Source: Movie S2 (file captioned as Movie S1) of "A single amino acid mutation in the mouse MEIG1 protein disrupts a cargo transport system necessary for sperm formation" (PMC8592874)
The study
MEIG1 binds a partner protein, PACRG. Earlier in vitro work pointed to one surface amino acid of MEIG1, tyrosine 68, as important for this binding. The authors used CRISPR/Cas9 to make mice in which tyrosine 68 is replaced by alanine (Y68A), and examined male fertility, sperm and testis.

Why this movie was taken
It is part of the basic examination of sperm from control and homozygous Y68A males, which were filmed at the same dilution, one movie each. Genotype is uncertain here: the caption attached to this file says Y68A mutant, but the two movies' captions may be swapped, and this may be the control. It is a single field of unstained sperm in transmitted light; there is no fluorescent marker, so colour tints report nothing. The sperm are epididymal; for counting, the paper released them from the cauda epididymis into warm PBS. Frame interval, magnification and scale are not given, and no clock or scale bar is visible.

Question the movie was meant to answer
How many sperm are in the field, what do they look like, and do they move, and if so how?

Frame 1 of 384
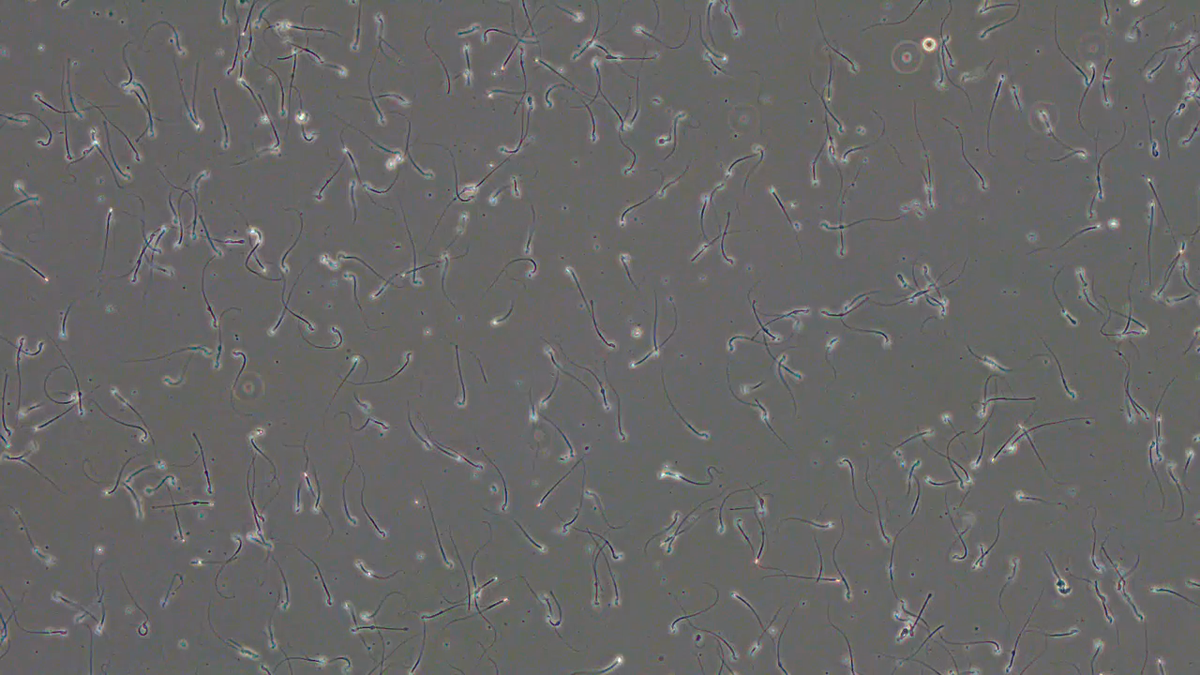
These are mouse epididymal sperm, each built to carry a compact nucleus on a single motile flagellum. Behind the head, the mitochondria-wrapped midpiece shows as a thicker, darker segment, and the principal piece tapers away as a fine thread. In a working sperm, dynein motors slide the axoneme's microtubule doublets, and this sliding is converted into travelling bends that push the cell forward.

That machinery is assembled earlier, in testis spermatids. Other work places MEIG1 and PACRG at the manchette, a transient microtubule sleeve thought to help deliver cargo for building the tail. Losing MEIG1 entirely leaves few, malformed, immotile sperm. The experiment asks whether changing tyrosine 68, and so possibly weakening PACRG binding, has similar effects.

Sperm are plentiful here, roughly 200 to 300 in the field, with many overlapping. Many have a small, sometimes visibly hooked head and a long, continuous tail, so spermiogenesis has produced many cells of grossly normal form. Some tails look short or sharply bent, but a tail leaving the focal plane also looks short. The varied flagellar curves could be beat phases or fixed bends, so one frame cannot establish motility. With genotype uncertain, this abundance cannot yet be credited to either control or Y68A.

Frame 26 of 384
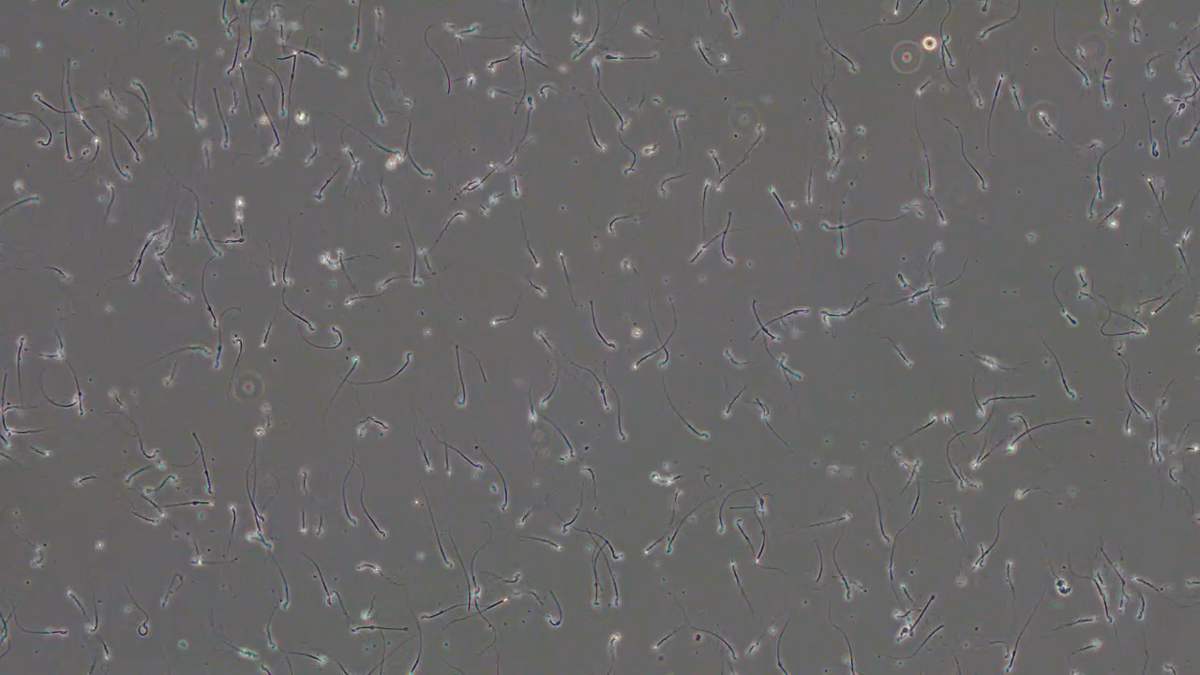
Many of these sperm are swimming, so their axonemes are generating real bends. Numerous cells have left their positions or turned, while close neighbours keep both place and tail shape. Those still cells may be stuck to the glass, so they cannot exclude flow by themselves, but free specks between the cells hardly shift over the same frames, and no current would give each tail its own changing curve. Other cells stay roughly in place while the flagellum changes curvature, as in a hooked cell that bends and straightens beside an unmoving one; these are probably stuck by the head or tangled, with dynein still working.

This divides the curves seen in the first frame: some were phases of a beat, others belong to tails that stay fixed. The fixed cells could be dead, adhered to the glass or structurally defective. In moving cells the thin principal piece often fades, leaving the thicker midpiece; this is probably blur and compression, not tail loss.

Widespread motility argues against a defect like complete MEIG1 loss, but fits either control sperm or Y68A sperm that retain function. Without a frame interval, beat frequency and speed remain unknown.

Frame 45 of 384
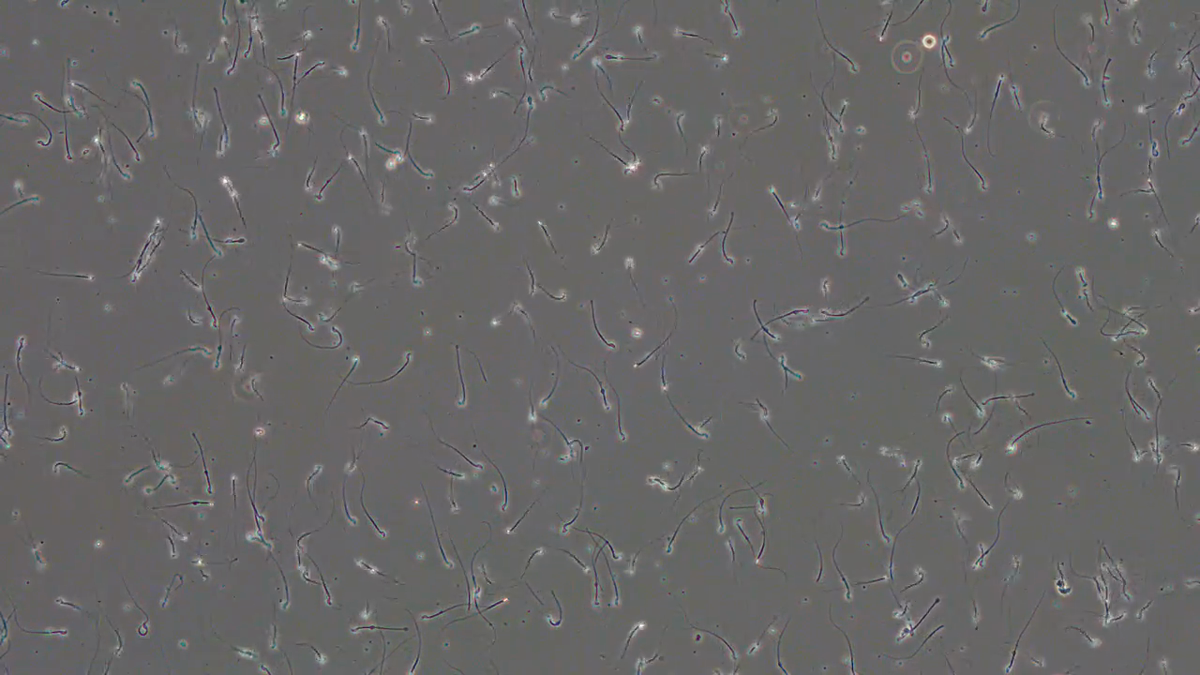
Motile sperm keep beating, and the interval separates travel from bending in place. One bright-headed cell in the upper left repeatedly straightens and curves its midpiece while its head advances by about half its visible length. Its dynein is bending the axoneme repeatedly and the bends yield thrust, though only a modest gain per beat. Near the left edge, another cell alternates between curved and straight while edging forward head-first, again bends converted into thrust. Small clumps also hold cells whose tails still swing, so clumping alone does not mean a dead axoneme.

Many neighbours hold exactly the same curve throughout, including several with long, continuous tails. Their stillness therefore need not reflect a missing or truncated flagellum; death, adhesion or inactive motors remain possible. This mix of swimming, tethered and still cells is common in released epididymal sperm, and does not settle genotype.

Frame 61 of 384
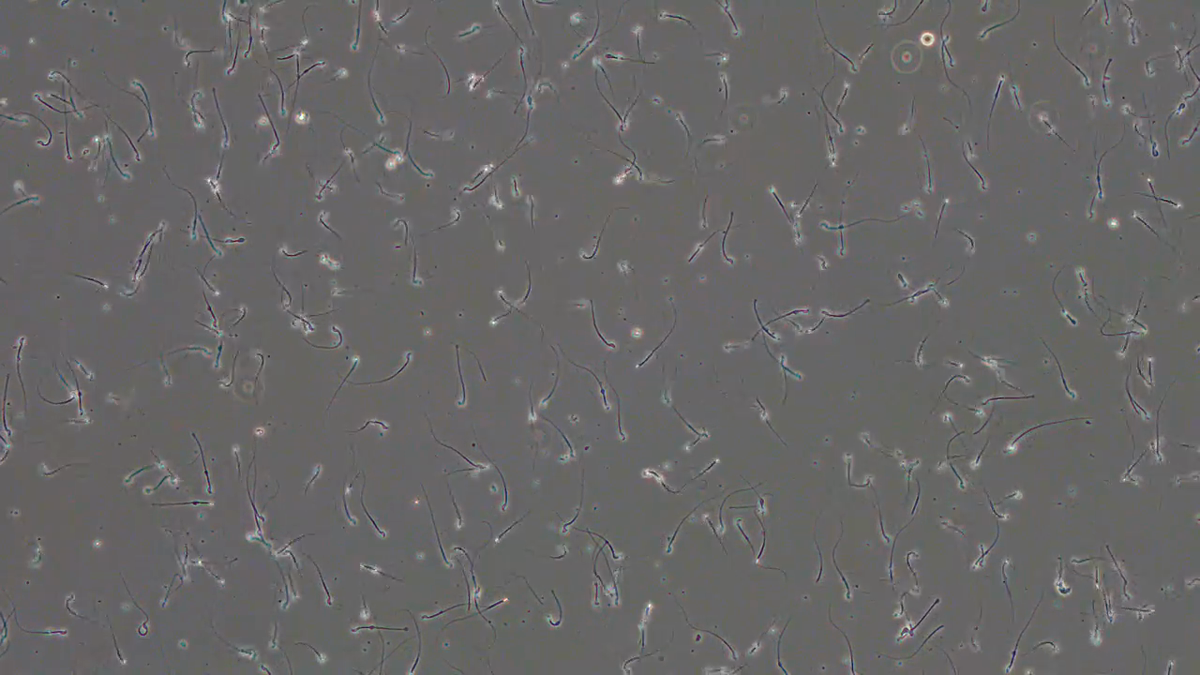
The sperm go on converting flagellar bending into travel, but for some the return is modest. Left of the paired bundle in the left part of the field, one cell advances head-first by only a fraction of its visible length, while its tail passes from straight to curved, nearly vanishes and reappears. That loss and return suggests rolling, or a beat plane tilting through focus, rather than a changing tail length. The cell near the left edge also keeps creeping head-first between hooked and straight shapes.

The bright-headed cell advances too, but more slowly than in the last interval, by about a quarter of its visible length while its midpiece swings through more than one bend.

Strong bending with little advance could reflect glass contact, an asymmetric beat or weak coordination along the axoneme. Medium could matter too: bicarbonate and calcium support sperm cAMP signalling, and plain PBS lacks both, though the filming medium isn't stated. Many long-tailed cells remain unchanged, so the motile and still groups persist, without identifying genotype.

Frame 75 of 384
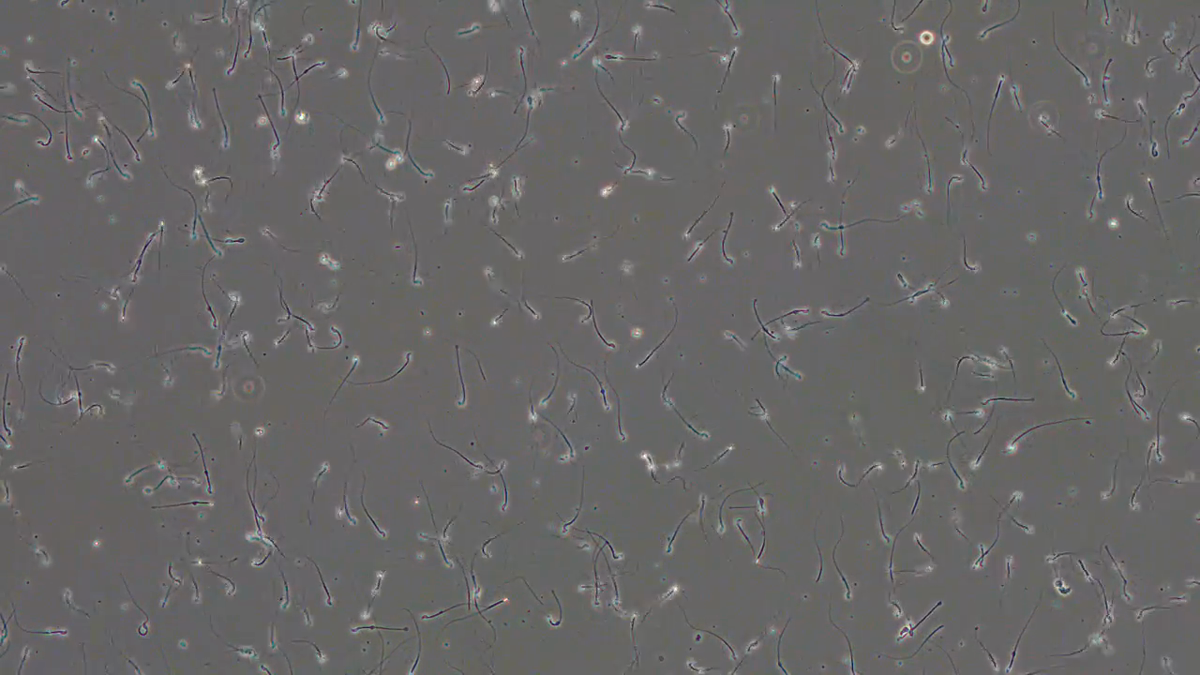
Slow swimming is bringing sperm into contact with each other. The cell I followed left of the paired bundle has advanced until its head met the bundle's lower end, and it is now no longer distinguishable as a separate cell. It may have aligned with its neighbours there or slipped out of focus. The clumps in this field may therefore partly come from motile cells running into neighbours, and need not reflect a defect made in the testis.

A cell to the right of that bundle edges head-first by roughly a third of its visible length, while its midpiece goes from hooked to straight. The bright-headed cell straightens and hooks repeatedly, its head rocking from side to side while still gaining about a quarter of its visible length. The rocking is the expected recoil of a free head against a bending tail, so this cell is swimming with a low yield per beat.

Between them, a still group keeps the same tail curves, and free specks shift far less than the swimmers, so the motion is flagellar rather than flow. Motility persists without obvious decline, and still does not identify genotype.

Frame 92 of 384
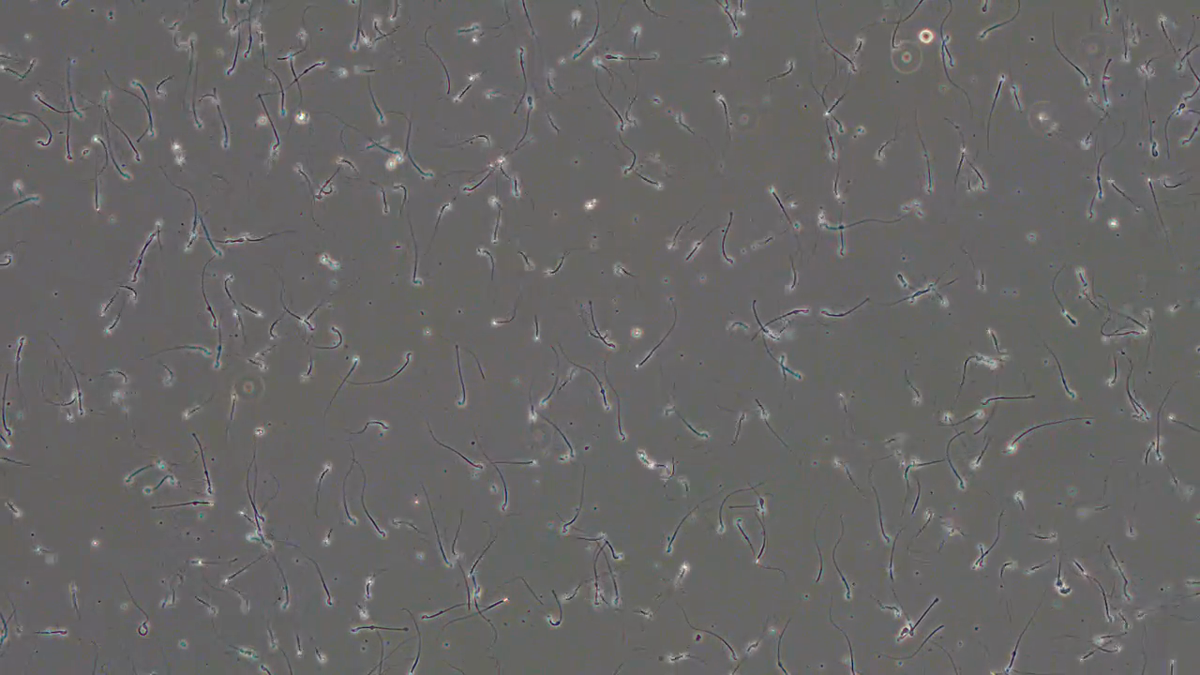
Sperm that make modest headway on each beat can still gain ground, and the bright-headed cell shows it. Its midpiece curls, straightens and fades, and its head has now moved head-first by more than half its visible length. Its head rocks about once every six or seven frames, and at its average pace each cycle carries it only about a sixth of its visible length.

To its lower right, another sperm advances in small steps, curved then straight, until its head meets the end of an immobile cell and the two appear as one long line. This second encounter could be a motile sperm adding to a clump after release, though overlap at different depths would look the same.

At the lower end of the paired bundle, flagella cross, curl and separate while the bundle's main shaft barely changes. Dynein is therefore still bending some tails there, probably against contact with neighbours. The previously followed cell may be among them, but I cannot identify it. Nearby hooked and long-tailed cells remain fixed, and genotype remains open.

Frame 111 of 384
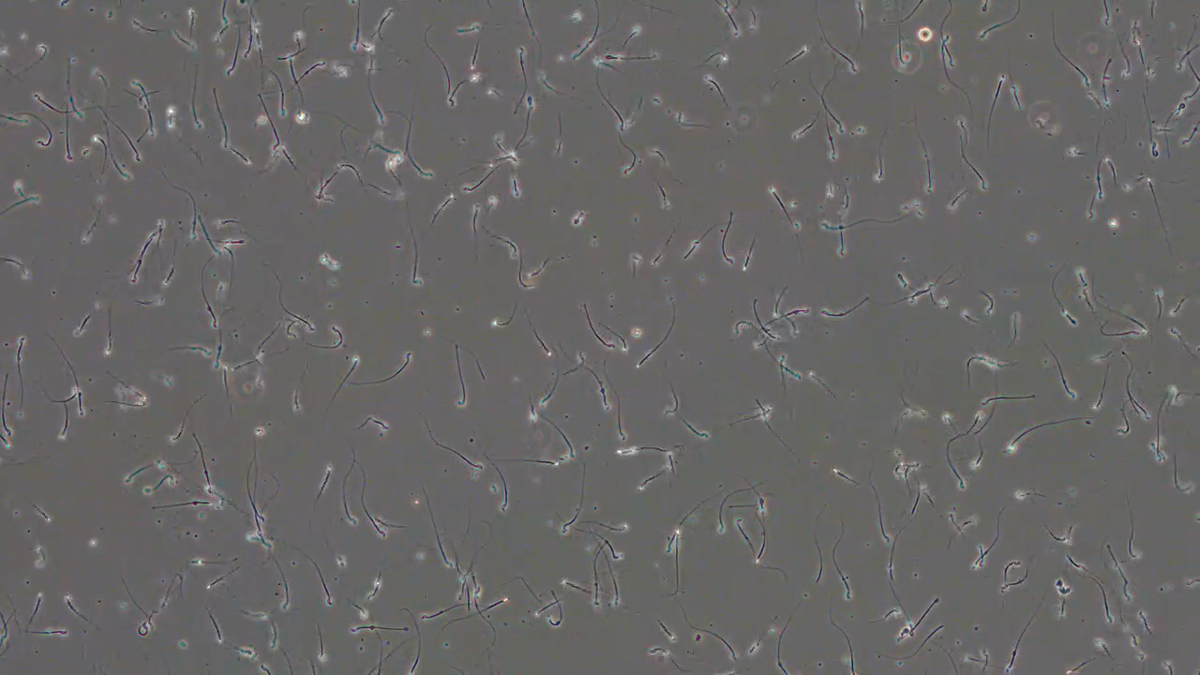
Contact between swimming sperm and other cells can be transient. The two flagella I saw crossing at the lower end of the paired bundle belong to cells that have now swum off head-first, diverging until a clear gap separates them from the bundle, whose main shaft has not moved. Their beat thrust was evidently enough to part them, so they were at most weakly stuck. The sperm that seemed to join an immobile cell end to end now shows again as a separate, bending cell beside it, so that long line was alignment or overlap.

The bright-headed cell continues head-first in small steps, its midpiece hooked, straight, then hooked again, and gains more than half its visible length. In the lower-left group, tails still swing around nearly fixed heads, so those flagella work against a tether. Nearby long-tailed cells remain rigid. Genotype is still open.

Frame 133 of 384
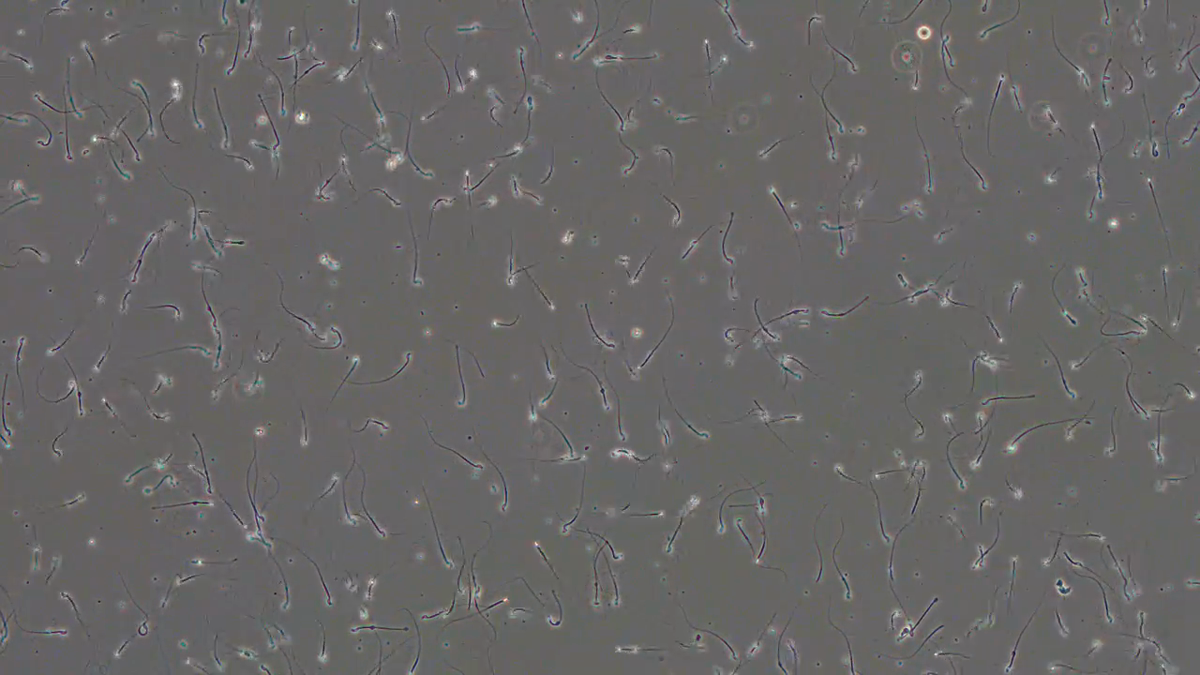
The swimming sperm gain ground in small steps and move far faster than the fluid. Near the middle of the field, one cell alternates between a straight and a hooked midpiece while moving head-first, and two smaller-looking neighbours also shift as they bend. The small loose specks around them creep together toward the upper left, by only about a tenth of a swimmer's visible length in this interval, so drift contributes little to these paths and dynein-driven bending is the best explanation.

A compact bright body with a short dark core glides downward past those specks at about five times their pace. It is therefore not passive debris; it is probably a sperm whose tail is curled or lies out of focus.

In the central clumps, flagella sweep back and forth around shafts that stay fixed. One tail beside the bright-headed pair there straightens and then curves while its base stays put, probably spending its force against a tether. The V-shaped pair of long-tailed sperm beside them remains rigid. Motility persists; genotype remains open.

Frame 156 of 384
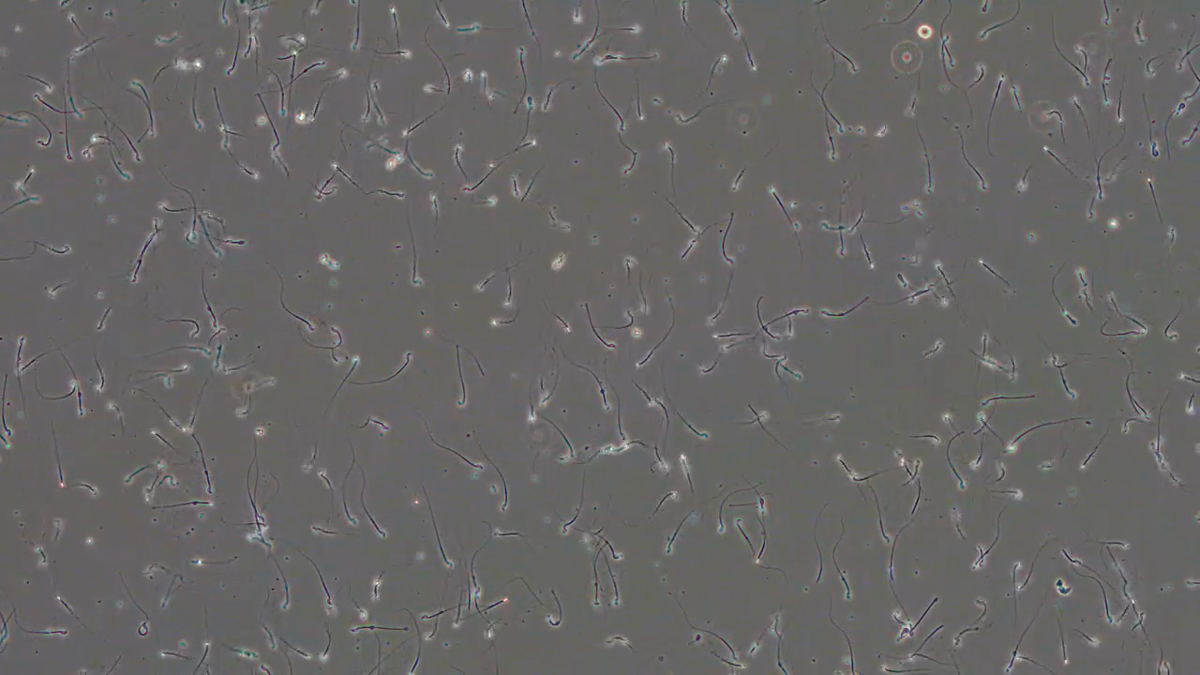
Flagellar thrust stands apart from fluid drift, because one sperm travels roughly against the flow. To the right of the middle, a cell lying against a small star-shaped tangle moves head-first out of it by about its own visible length, leaving a clear gap. Its tail alternates between straight and curved as it goes. Over the same interval the free specks creep slowly the other way, toward the upper left, so flow would not carry the sperm on this path. The tangle held it weakly at most, like the pair that left the bundle earlier.

Other cells also outrun the drift: one slips past a motionless cross-shaped group while bending, and another advances in small steps until its head meets a still neighbour. The compact bright body keeps gliding on its own downward course, much faster than the specks. In the upper left, the bright-headed sperm followed earlier turns from its upward course to swim sideways, so its path is curving.

The long-tailed sperm around them hold their curves, probably stuck, dead or inactive. Genotype remains open.

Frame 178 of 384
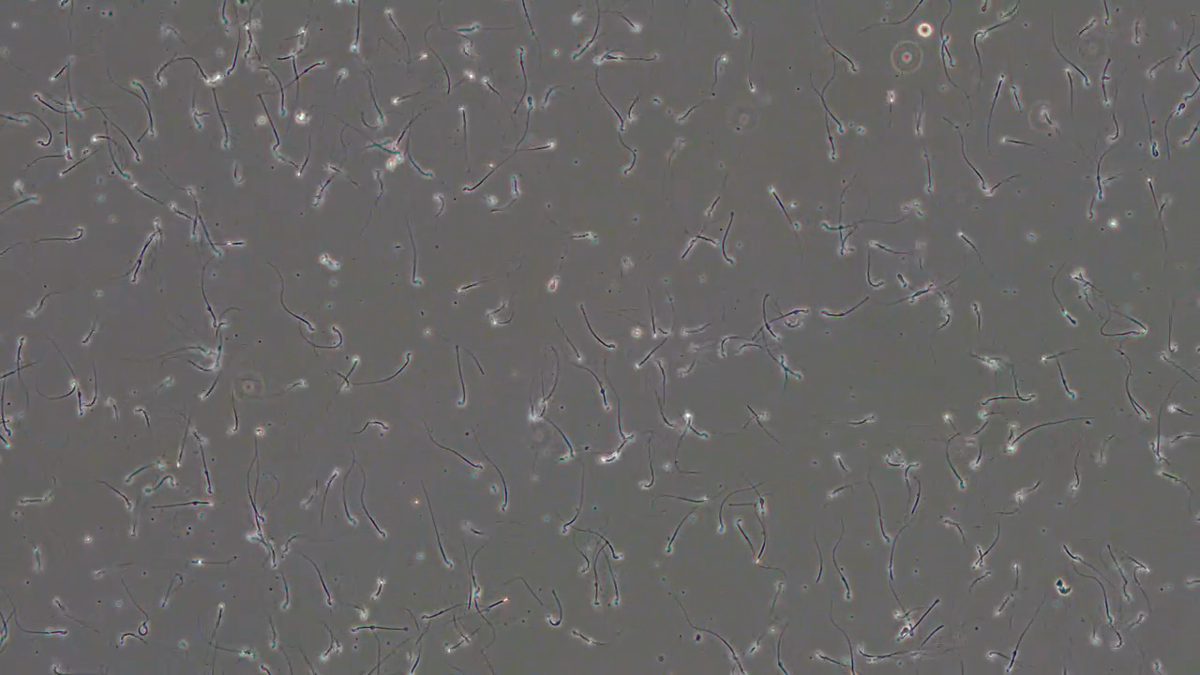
Flagellar thrust now carries a sperm about ten times as fast as the fluid drifts. Just below the middle of the field, a cell with a bright head advances head-first by most of its visible length, its tail alternately curved and straight, while free specks nearby creep only a tenth of that in a broadly similar direction. Passive transport cannot explain this speed, so its axonemal bends are producing net propulsion. By the end it overlaps the head region of a still, curved sperm without moving it.

The compact bright body glides almost the opposite way, also faster than the specks, which fits two independently swimming cells rather than a swimmer and a drifting particle.

Nearby, a sperm beside a pair of still cells keeps its head in place while its midpiece swings from oblique to upright to sideways. Its long, thin tail shows at some moments and is lost at others, so its short look now is probably tilt out of focus rather than truncation. Dynein seems active but the head tethered. Many neighbours stay rigid, and genotype remains open.

